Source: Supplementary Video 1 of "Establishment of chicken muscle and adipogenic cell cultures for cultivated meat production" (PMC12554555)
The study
The authors isolate stem cells and muscle satellite cells from chicken embryos, grow them as muscle and fat cells, and characterise them as ingredients for cultured meat.

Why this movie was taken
It belongs to the description of the muscle cultures. Satellite cells from thoracic and hind limb muscle of 15-day chicken embryos were grown as myoblasts to about 90% confluence, then switched to differentiation medium (DMEM high glucose, 2% FBS, 41°C in the methods) meant to induce myotubes and myofibers. The caption describes the filmed cells as multinucleated myotubes differentiated in vitro from myoblasts. Single panel; it appears to be unlabelled transmitted-light imaging, with no fluorescent marker, so grey levels show only cell outlines and texture. No genetic modification or added stimulus is mentioned. The day of differentiation, frame interval, real duration and scale are not stated, and the first and last frames show no clock or scale bar. About 50 of the 300 frames are duplicates.

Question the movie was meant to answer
What, if anything, do the differentiated muscle cells do over the recording, where in the field, and with what timing?

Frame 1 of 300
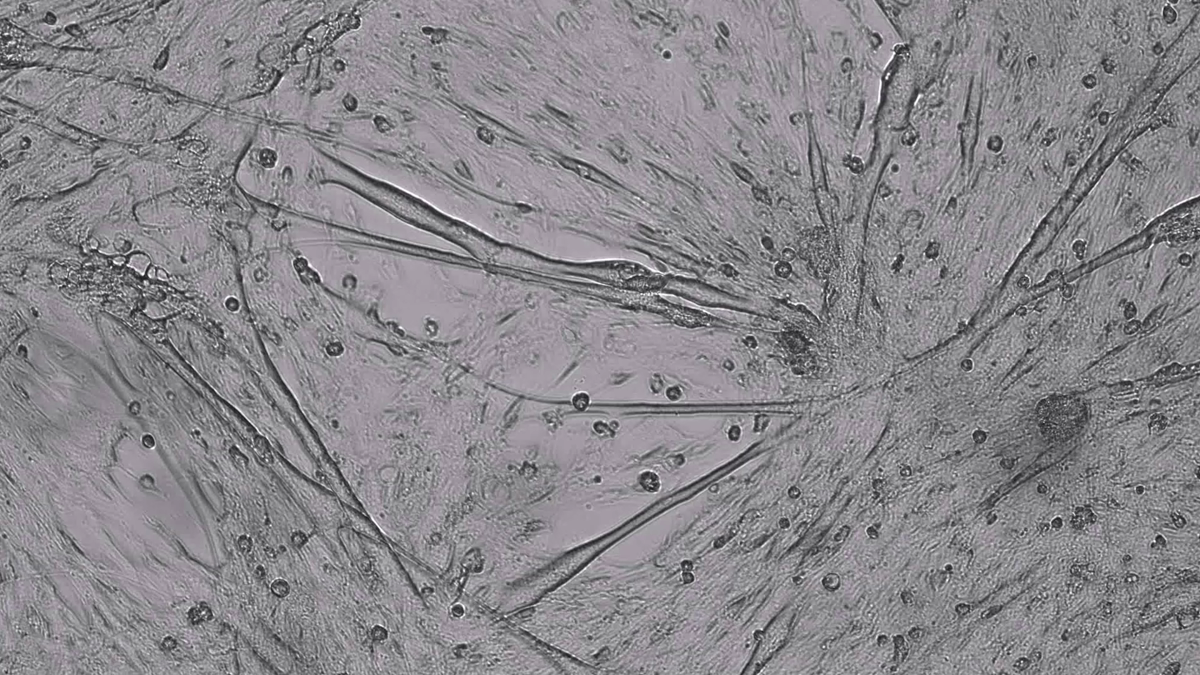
This culture holds embryonic chicken muscle after satellite-cell-derived myoblasts have been pushed out of the cell cycle by low serum. In such cultures, myoblasts align, adhere through cadherins and fuse with the help of Myomaker and Myomixer, and the resulting syncytia assemble actin and myosin into sarcomeres. Once the membrane is excitable and the sarcoplasmic reticulum can release calcium, avian myotubes often twitch spontaneously, without nerve. The recording can test whether these tubes have reached that stage, and whether they act alone or together.

Fusion looks well advanced: long, thick, smooth-edged myotubes, some apparently branched, run far beyond the length of the short spindle cells beneath them, although unstained nuclei cannot be counted here. Several tubes converge on a dense cellular hub and cross sparsely covered gaps as straight cables, which suggests they are under tension and anchored mainly near their ends. A contraction there would probably pull on the hub and its neighbours. The surrounding spindle cells are probably unfused myoblasts and fibroblasts, forming an aligned, compliant sheet. Scattered round cells are probably dead or loosely attached, and the dark granular clumps may be cell aggregates or debris caught at attachment sites. A single frame shows the architecture for contraction, but cannot show whether any tube is active.

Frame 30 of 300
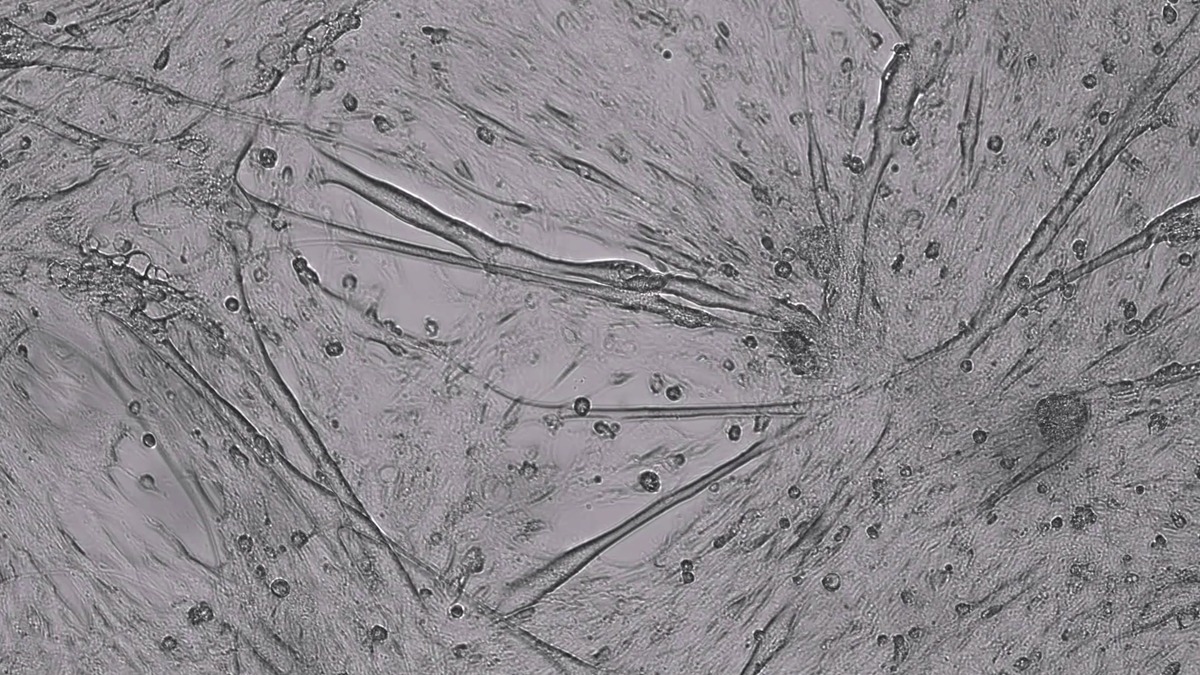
Several myotubes seem to be relaxing from contractions that began before the recording. The thin, nearly straight tube running into the hub bows gradually toward the thick oblique tube from frame 1, fastest around frames 15–21, and then slows. By frame 30 its round cell has moved about a quarter of its own diameter. The movement is lengthening as well as bending: the beaded strand at the tube's far end draws away from the hub, while the round cell moves slightly toward it. Loose cells in the gap stay put, which argues against stage drift.

Other tubes settle over the same frames by smaller amounts, less than a tenth of that cell's diameter. They include the anchor of the oblique tube, the merging pair beyond the hub and tubes across the gap from it. The thick branched tubes do not visibly lengthen. Falling calcium and loss of actomyosin force, with the stretched sheet pulling the tubes back out, would explain slow movement that fades toward rest. Slipping anchors could also release tension, although they would have to yield in several places at once. The contraction itself is not seen. A darker patch over the spindle cells beyond the oblique tube is blurred and changes position across cell outlines that stay still, so it is probably floating material, not bunched cells.

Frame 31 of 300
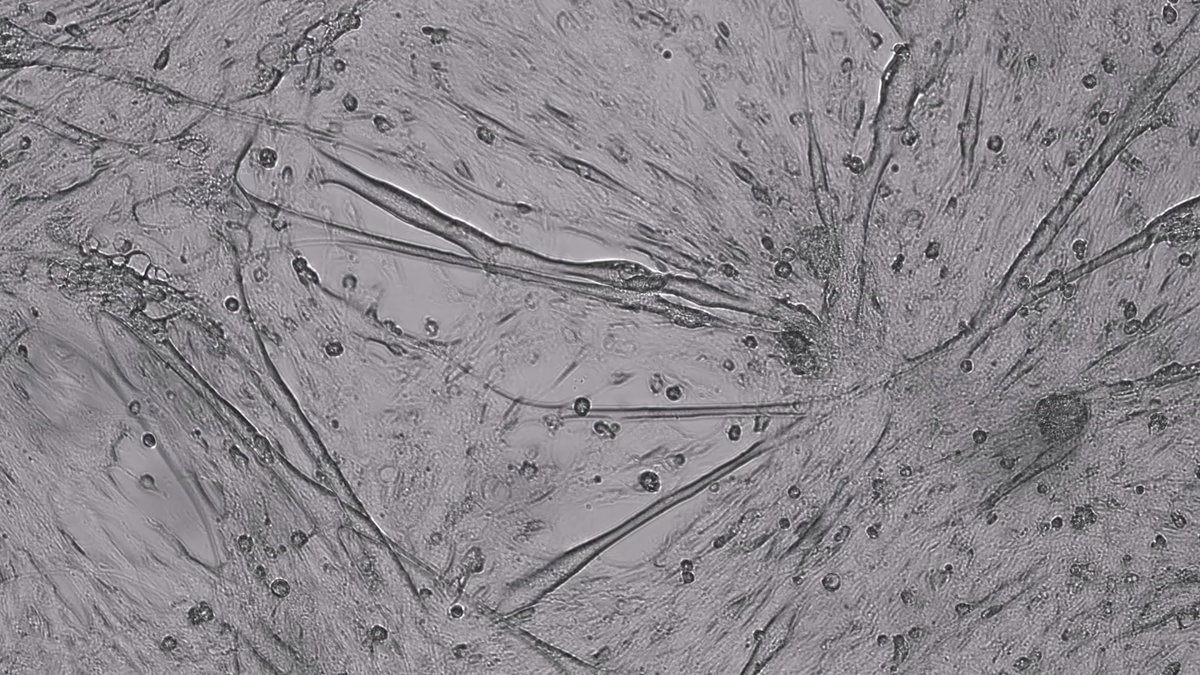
The myotubes stay mechanically quiet across this single-frame step. The thick branched tube, the slender tube running beside it and the granular swelling where they meet keep the same length, width and position. The thin tube entering the hub also stays where it settled earlier, with its round cell still attached, so it has neither relaxed nor been pulled further.

Slight differences in fine texture across the spindle-cell sheet come without displacement of cells or their edges, so they probably reflect image encoding rather than contraction. One frame is too short to separate sustained tension from a passively slipped anchor. It also does not show that these tubes cannot contract: in other myotube cultures, spontaneous twitches are often separated by rest, and calcium changes too small to shorten the tube would be invisible here without a reporter.

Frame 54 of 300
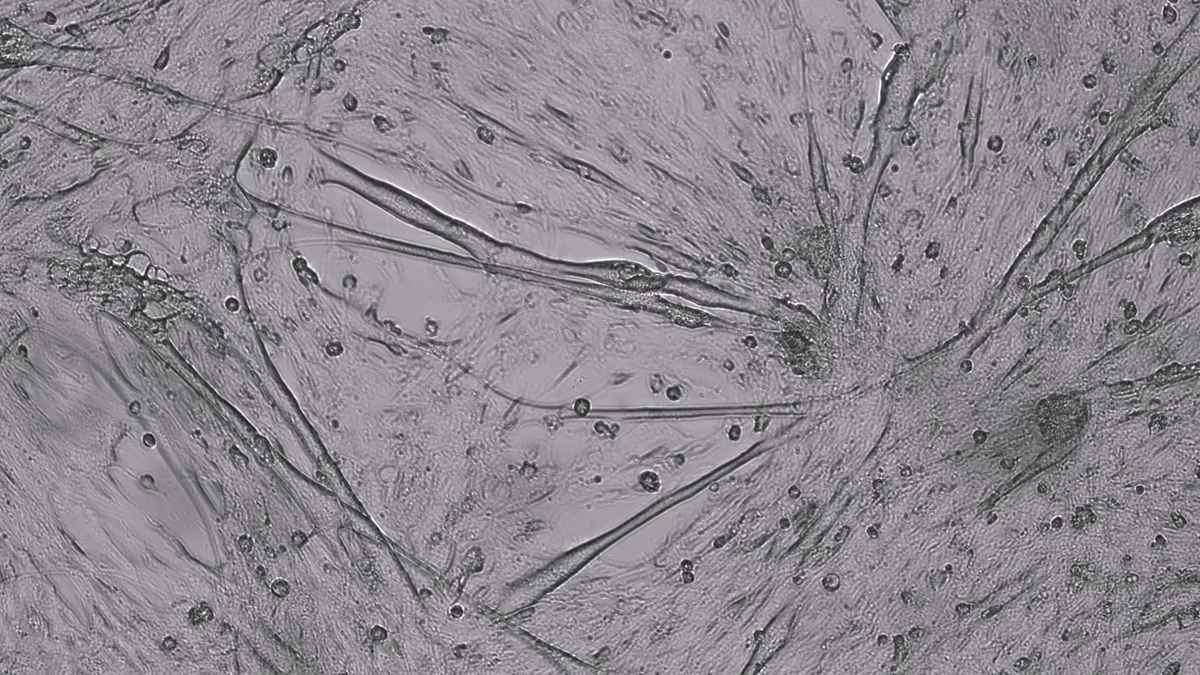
The myotubes come to rest over this interval, with no visible twitch. The thin tube entering the hub bows only slightly further toward the oblique tube, carrying its round cell by less than a twentieth of that cell's diameter, and the movement keeps slowing. The thick branched tube, the oblique tube and the tubes on the hub's far side neither shorten nor tug on the hub.

The dark patch over the spindle cells beyond the oblique tube leaves the streaks it lay on and drifts toward a round cell nearer the gap. The cells beneath keep their outlines, so it is material out of focus above the sheet and says nothing about their tension.

A slow approach to a stable, bowed shape is what a tube would show as the last active force decays and the elastic sheet takes over. Slow yielding of an anchor could look similar. Because the frame interval is unknown, the length of this rest cannot be given, and it may be a normal pause between contractions.

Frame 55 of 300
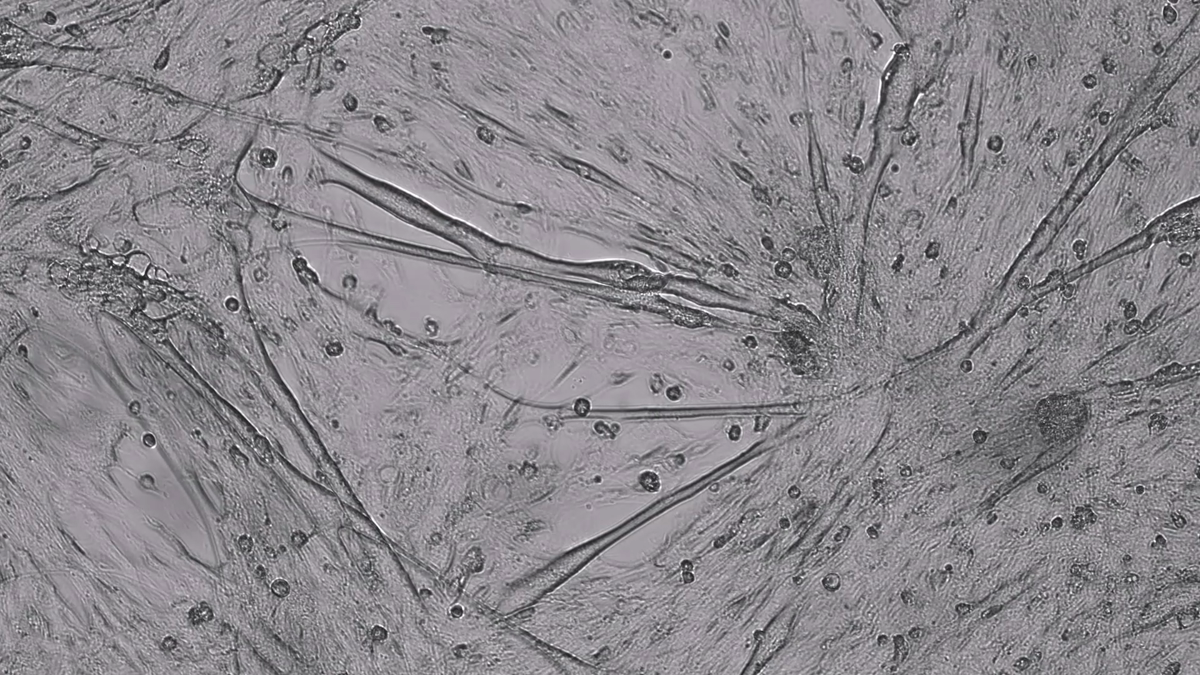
The myotubes remain mechanically quiet across this single-frame step. The thin tube entering the hub, its attached round cell, the oblique tube below it and the thick branched tubes with their granular swellings all keep their positions and widths. The hub's dense cell clump is not pulled in any direction either, so no attached tube has delivered a detectable tug. The slight sharpening of fine texture across the sheet moves no cell edge and is best read as image encoding.

The forces on the hub therefore still balance, whether the tubes carry steady actomyosin tension or simply rest at their anchored length. This step adds no evidence for either explanation of the thin tube's earlier shift. It also leaves open whether the tubes are excitable, since a pause between twitches, or a calcium rise too small to shorten a tube held at both ends, would look the same without a reporter.

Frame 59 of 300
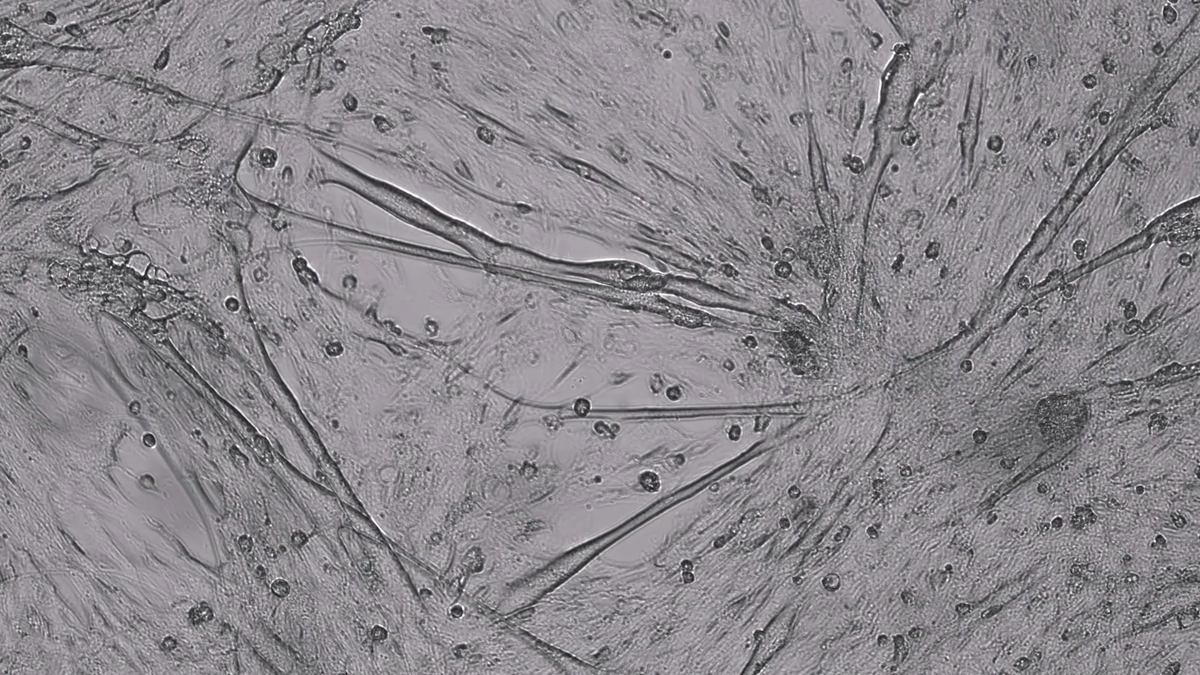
The myotube network stays mechanically quiet over these four steps. The thin tube and the oblique tube keep their entry points into the hub, and the tubes on its far side keep their course and width. The dense round aggregate beyond the hub, with spindle cells fanned toward it, also stays in place, as do the round cells scattered over the sheet. The aggregate barely moved while the thin tube relaxed early in the recording, however, so only a stronger pull through the hub would be likely to show there. The faint texture changes here displace no cell edge and do not build in one direction.

This argues against a visible contraction during these frames, but it does not show that the tubes are inexcitable. Steady tension between fixed anchors, or a rest between twitches, would look the same, and with duplicated frames in the movie, four steps may cover even less real time than they suggest.

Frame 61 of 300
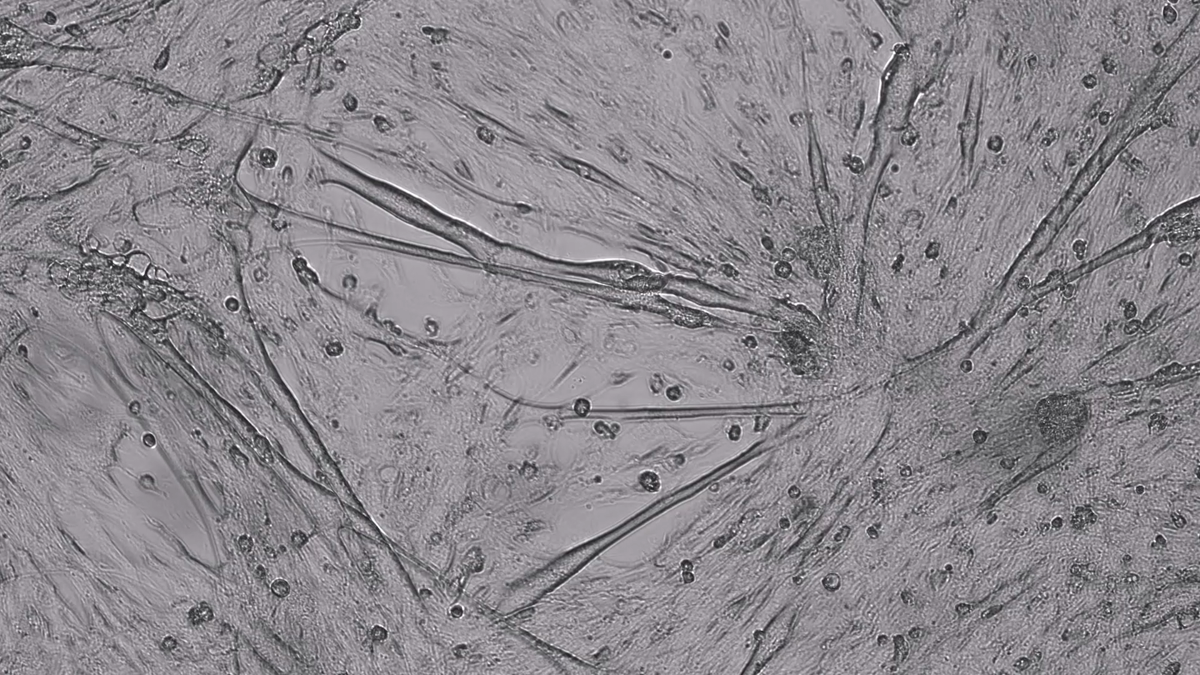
The myotubes and their hub stay in mechanical balance over these two steps, with no visible twitch. Around the hub, the paired tubes on its far side keep the same junction and the same course into it. The thin tube still ends where it did, and the granular clumps and round cells between the tubes hold their spacing. The dense aggregate and its fan of spindle cells are not stretched or bunched. Only fine texture differs, and no cell edge moves with it.

Because tubes enter the hub from several sides, one shortening alone would probably shift the hub or slacken a tube opposite it, and neither is seen. Nearly equal opposing pulls could still cancel, so steady actomyosin tension remains possible, as does passive anchoring. Two frames of unknown real duration, possibly including a duplicate, cannot tell a rest between twitches from a lack of excitability.

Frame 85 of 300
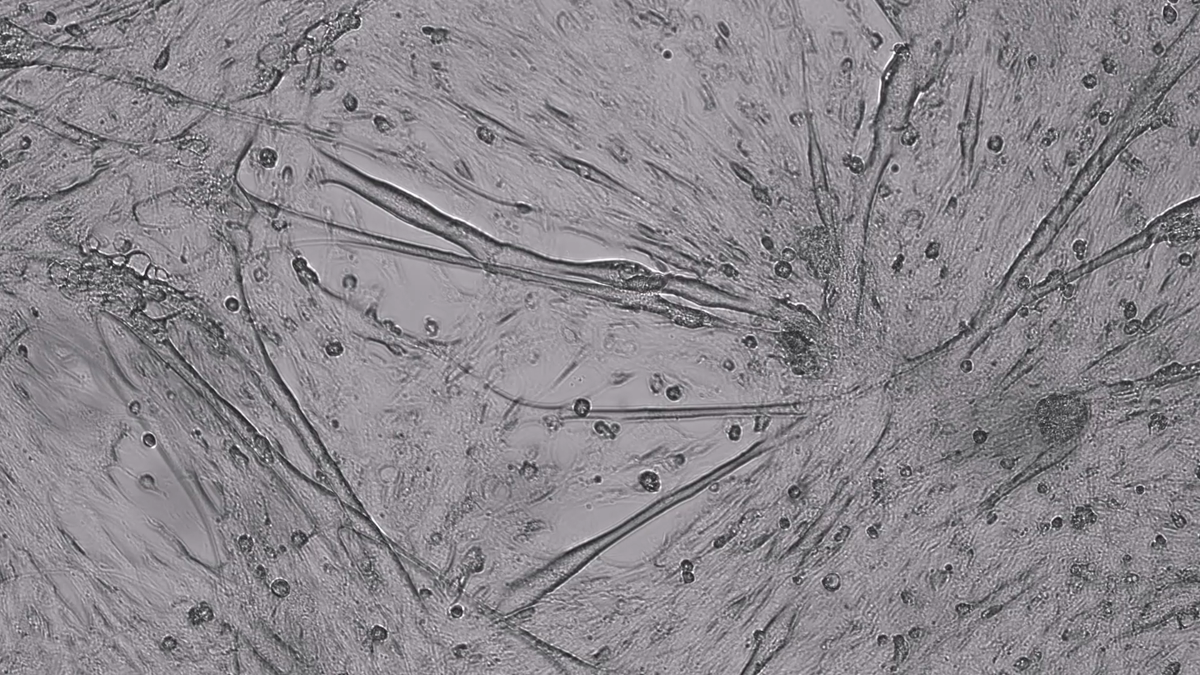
The myotube network stays at rest across these 24 frames. The tubes that meet on the hub's far side keep their junction and course. The thin tube and the oblique tube hold their entry points, and the granular clump where the thick branched tubes end is neither pulled inward nor released. The round cells beside the hub and the dense aggregate beyond it keep their spacing throughout, so no brief tug is evident. The blurred shadow that lay over the spindle cells beyond the oblique tube reaches a round cell nearer the hub, while the cells it passes keep their places, as floating material would.

The thin tube's round cell has moved by only about a fiftieth of its diameter, so its bowed shape is now nearly constant. A stable shape after a movement that faded so smoothly fits a tube settled at its resting length, although an anchor that slipped and then held would also be stable. Whether these tubes are excitable remains open, because quiet tubes may simply be resting between spontaneous discharges.

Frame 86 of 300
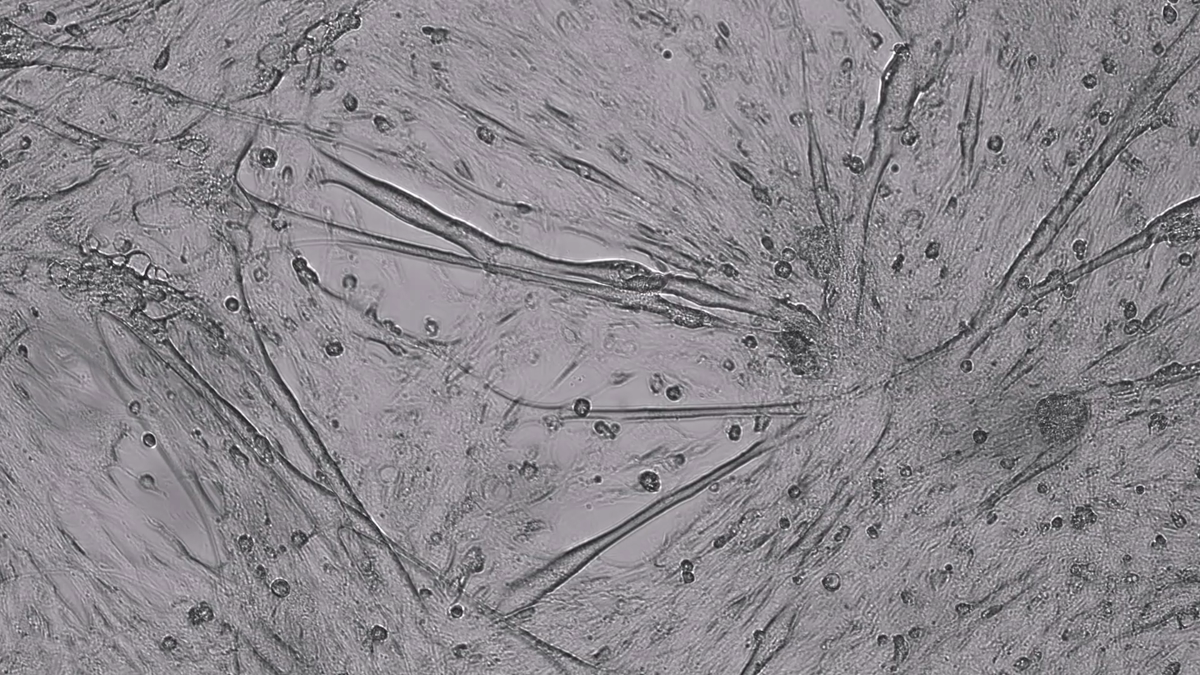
The myotubes stay mechanically quiet across this single-frame step. The tubes that reach the hub from beyond the aggregate keep their junction and the round cells stuck along them, and the aggregate, its fan of spindle cells and the slender tube-like cell leaving its lower edge all hold their positions. Only fine texture sharpens across the sheet, with no cell edge moving, so it most likely comes from image encoding.

Stillness around the aggregate is weak evidence, because it hardly moved even while the thin tube relaxed early on; small loads seem to be absorbed near each tube's own attachments. The thin tube itself is also still, so the balance of forces described earlier persists. One step of unknown duration cannot tell resting but excitable tubes from immature ones, and it adds nothing new on whether the early shift was relaxation or a slipped anchor.

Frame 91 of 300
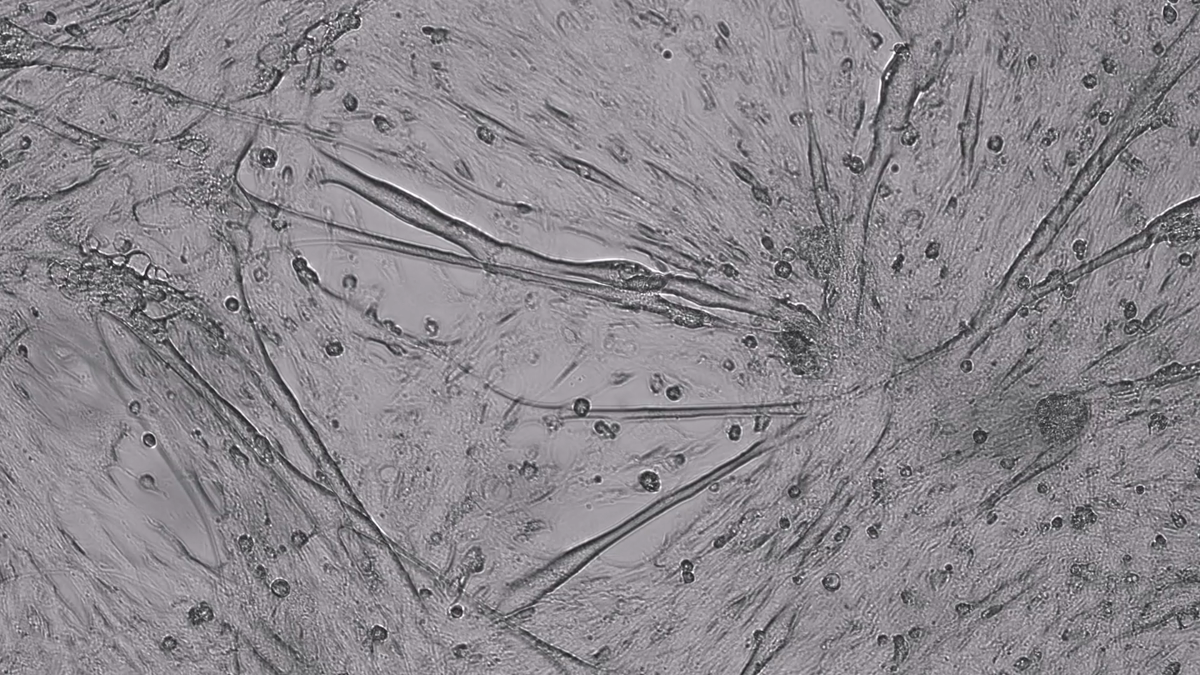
The myotubes stay mechanically quiet through the first four of these five steps, and the thin tube may be starting to move in the last. At frame 91 it sits very slightly away from the oblique tube, by about a fortieth of its round cell's diameter, with the largest offset near that cell and less toward the hub. The shift is close to the detection limit, but its graded shape is what a tube held at both ends would show if tension began to rise.

The two tubes that merge on the aggregate's side keep their junction and their single curved path into the hub. The oblique tube and the thick branched tubes opposite also hold their positions. The aggregate and the round cell in its fan of spindle cells keep their spacing from the hub, so any new force is confined to the thin tube. A single small step cannot tell the beginning of a contraction from noise, and the long quiet before it fits a rest between contractions as well as passive anchoring.

